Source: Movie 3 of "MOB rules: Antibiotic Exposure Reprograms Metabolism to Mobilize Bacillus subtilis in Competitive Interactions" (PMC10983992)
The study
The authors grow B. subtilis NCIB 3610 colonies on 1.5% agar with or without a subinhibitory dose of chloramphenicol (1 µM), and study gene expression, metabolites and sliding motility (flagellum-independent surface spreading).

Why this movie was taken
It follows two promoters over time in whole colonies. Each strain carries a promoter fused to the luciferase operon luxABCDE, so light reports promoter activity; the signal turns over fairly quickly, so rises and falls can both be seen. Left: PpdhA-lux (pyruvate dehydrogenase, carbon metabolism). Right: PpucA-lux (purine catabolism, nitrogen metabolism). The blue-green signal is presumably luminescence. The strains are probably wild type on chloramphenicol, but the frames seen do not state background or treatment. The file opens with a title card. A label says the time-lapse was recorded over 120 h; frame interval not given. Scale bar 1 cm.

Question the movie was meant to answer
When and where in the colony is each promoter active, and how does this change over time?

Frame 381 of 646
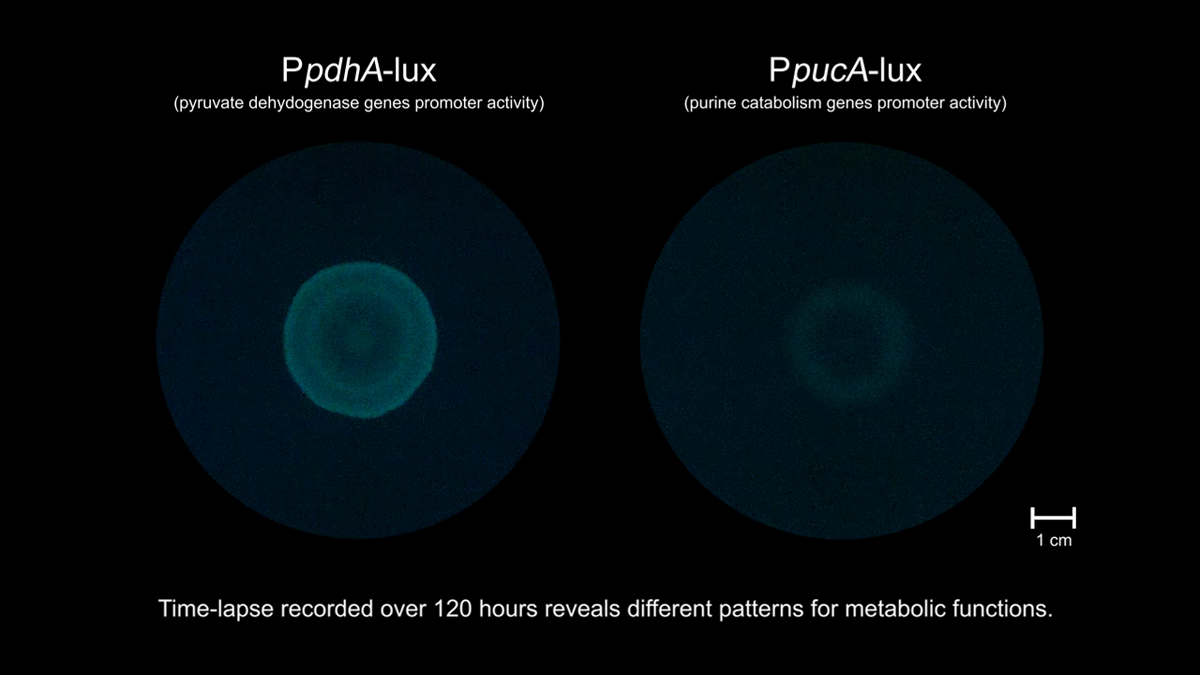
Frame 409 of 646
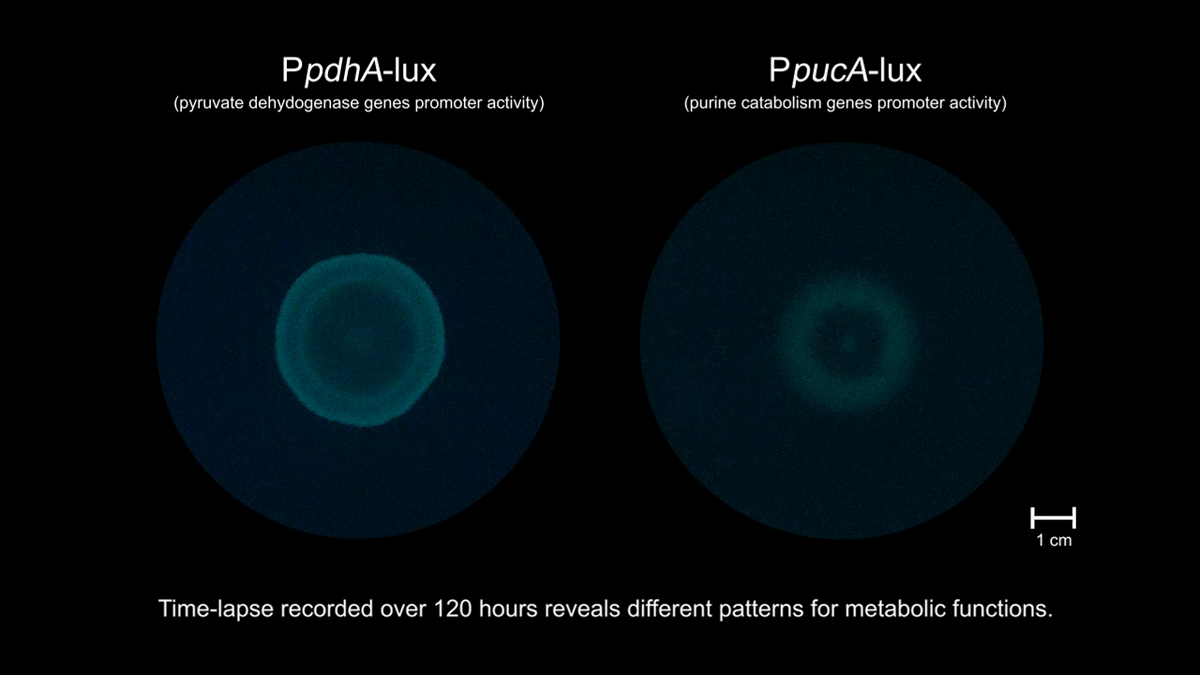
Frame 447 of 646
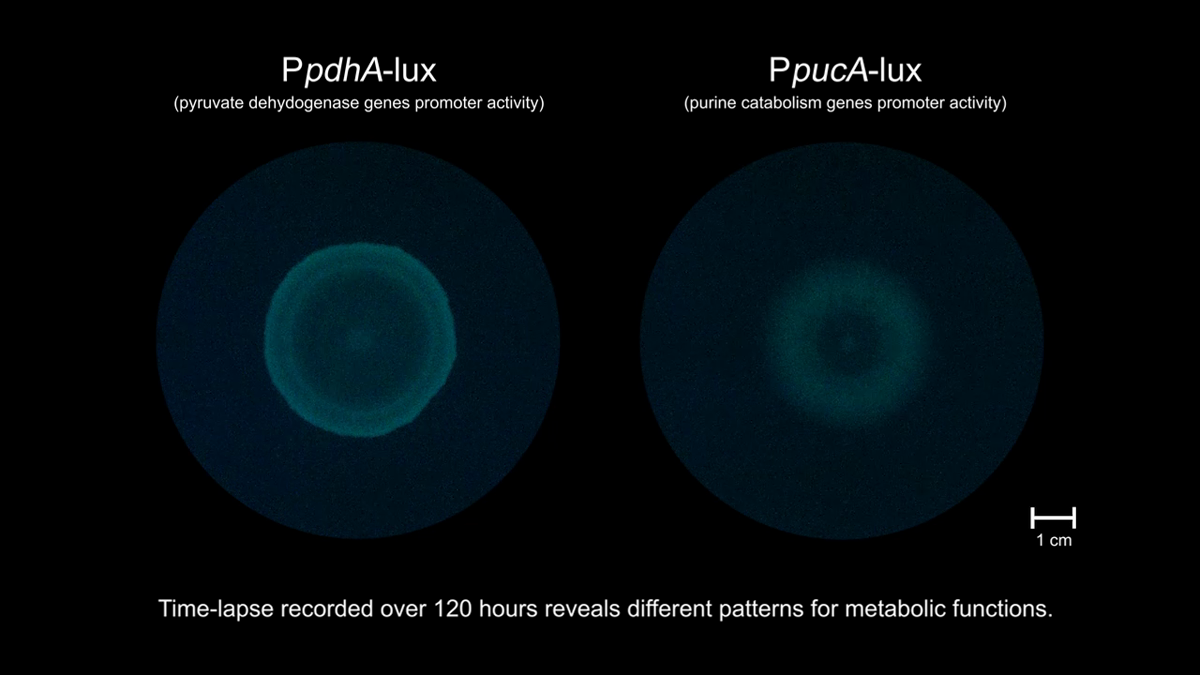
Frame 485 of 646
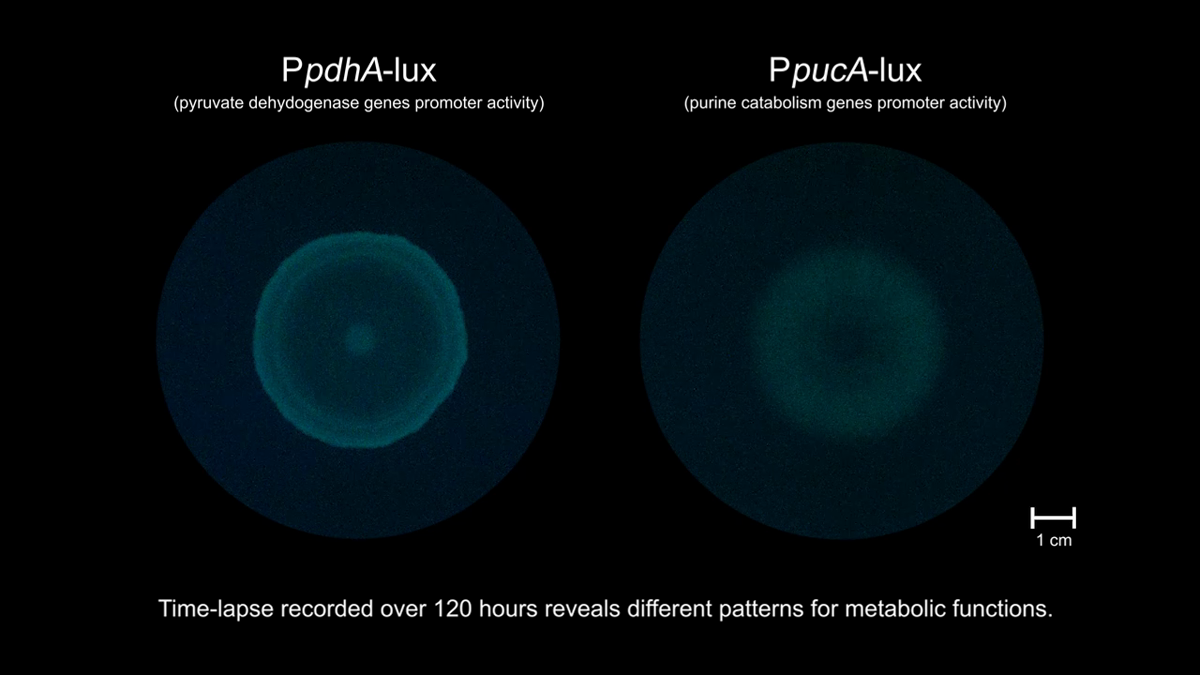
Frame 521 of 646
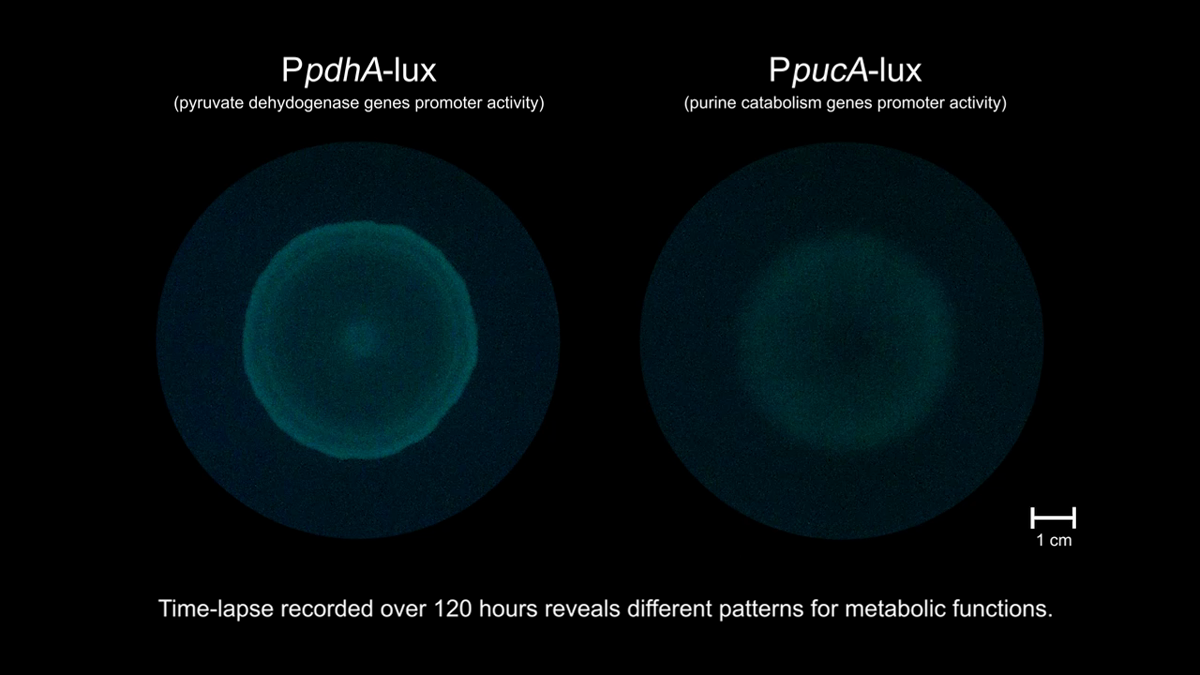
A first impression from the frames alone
Founder cells swap reporters: a small PpucA spot rises and falls as PpdhA is re-induced in the same region. Seen in frames: on the PpucA plate a spot about 3 mm wide appears inside the dark hole, is clear at frames 405-442, and blends away by about 479-485. On the PpdhA plate the founder patch, nearly lost at 405-424, regains light from about 447 and is a distinct patch about 6 mm wide at 479-516. The order is purine catabolism first, then renewed pyruvate dehydrogenase expression. Inference: founder cells may pass through a nitrogen-scavenging phase that ends when lysis products or re-used overflow carbon become available. Opposite trends in the two plates make a pure change in oxygen or energy for luciferase less likely, but the plates are separate colonies.

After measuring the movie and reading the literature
Colony centre pulses purine reporter, then relights pyruvate reporter
In one spreading Bacillus subtilis colony the original inoculation spot briefly glows with a purine-breakdown reporter, and in a second colony the same spot brightens again with a pyruvate-dehydrogenase reporter; the signals overlap in time, and no colony carried both reporters, so a switch from one to the other is untested.

Missing tests come first. No colony here carries both reporters, there is no constitutive lux control, and each time course is one colony. A switch from one promoter to the other is therefore untested (0 colonies), whatever the pixels show.

What the pixels show is that the inoculation zone of a sliding B. subtilis colony is not metabolically quiet while the edge advances. On the PpucA plate (1 of 1 colony) a spot 3.6 mm across appears inside the dark hole after about frame 360, peaks near 430 and is no longer distinct by about 470. Its contrast, about 20 grey levels, compares with a null SD of 0.86. It fades by dimming and by infilling of the hole. On the PpdhA plate (1 of 1 colony) the founder disc reaches a minimum near 417, rises 48% by 501, and widens from 5 to 9 mm as the brightening creeps outwards, while rim and mid-colony do not follow. This is the second rebound, and the patch was never nearly lost.

So the first reader's observation holds, but 'swap' does not. The PpucA peak precedes the PpdhA peak on the movie clock, yet the PpdhA turn-up (frame 407-417) begins before PpucA peaks (425-431), and PpdhA is then at two thirds of its rebound level. Ages of the two colonies cannot be aligned: one edge measure puts the PpucA colony some 40 frames ahead, another puts them level.

The paper's stills are the best outside check. Figure 8A, 48 h with chloramphenicol, shows both founder spots. In codY-deletion stills a PpdhA patch is present in 2 of 2 panels and a central PpucA spot in 0 of 2. In that mutant the two are uncoupled, although stills can miss a shifted pulse and do not show a rebound. The text calls PpucA internal and progressively increasing, and the passages read describe neither its decline at the centre nor the PpdhA return.

I favour two local, overlapping events: a purine-catabolic pulse and a partial PpdhA return. Carbon re-use, as in swarm pyruvate cross-feeding, is plausible but untested, as are lysis and CodY dependence of the pulse. Light that follows NAD(P)H supply is not excluded. Against the source paper, what is left as new is the decline and the spreading rebound, one colony each.

The deciding experiment is a two-colour PpucA/PpdhA strain beside a constitutive lux strain, in replicate founder zones, with pucR and codY deletions. If PpdhA rebounds without a PpucA pulse, the order is coincidence.

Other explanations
(a) Sequential founder programme (first reader): peak order fits. Against: PpdhA turns up before PpucA peaks, the delta-codY stills uncouple the spots, and order was tested in 0 colonies. Plate age cannot be aligned because the PpucA colony edge is dark: its outer glow at frame 641 reaches r 169 px against 157 at the 15% level, which would put it some 40 frames ahead and bring its peak close to the PpdhA rebound; but the half-maximum edges are equal (153 and 153). About 0.15.
(b) Luciferase substrate/redox change: lux light in B. subtilis rose with constitutive gdh, normally forespore-specific, and depends on NAD(P)H. A multiplier common to age-matched colonies does not explain PpucA dimming while PpdhA brightens, but with a plate offset or a falling promoter it survives. Not excluded; about 0.17.
(c) Optical change at the centre: Fig. 8A bright-field has a darker centre at 48 h; the one +Cm colony in Movie 2 only darkens smoothly (green 218 to 195, frames 180-500), with no pulse. About 0.03.
(d) Camera gain, background flicker: flicker exists, but the rim and mid-band do not follow, and the dark-plate null SD is 0.86. Not supported.
(e) Lysis-released purines or nutrients: no marker; untested.

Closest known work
Nearest: PMC10983992 (source, opened): same reporters; both founder spots visible in 48 h stills. Left as new: the PpucA spot's decline and the outward-spreading PpdhA rebound, each in 1 colony.
PMC10686836 Jeckel 2023 (opened, passages): 3610 swarms; cells at the front secrete pyruvate, and later cells at the same place consume it with TCA genes up. Same kind of idea; differs in swarming on soft LB agar, and no purine-then-pdhA founder pulse in the passages read.
PMC13689557 (opened, passages): lux resistance reporters on the same chloramphenicol colonies shift from centre at 24 h to edge at 48 h; no late centre rebound described; a promoterless control is mentioned for liquid assays only.
PMC10661151 (opened, passages): mother colony transcriptome distinct from the swarm, purine biosynthesis down, glutamine uptake up; 24 h snapshot.
PMC9768902 (opened, passages): lux output tracks NAD(P)H; basis of the artefact rival.
PMC6529636 (opened, passages): metabolic remodelling over time in pellicles, no founder zone.
PMC5821984 (opened, passages): discovery of the sliding response; no pucA/pdhA reporters in the passages read.

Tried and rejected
Duplicate-frame test: none found. Channel artefact: green and blue agree. Plate-wide gain: rim and mid-band do not follow. First null, discs near the plate periphery: SD about 5, maxima up to 20; PpdhA contrast at 421-431 (14.4) did not pass it; replaced by dark-plate discs, SD 0.86, which are matched for PpucA only. One script failed. Early scale-bar searches caught caption text; corrected to 45 px per cm. Movie 2 centre: smooth darkening, no pulse. Aligning colony ages: the 15% and half-maximum edges disagree, so it could not be done.

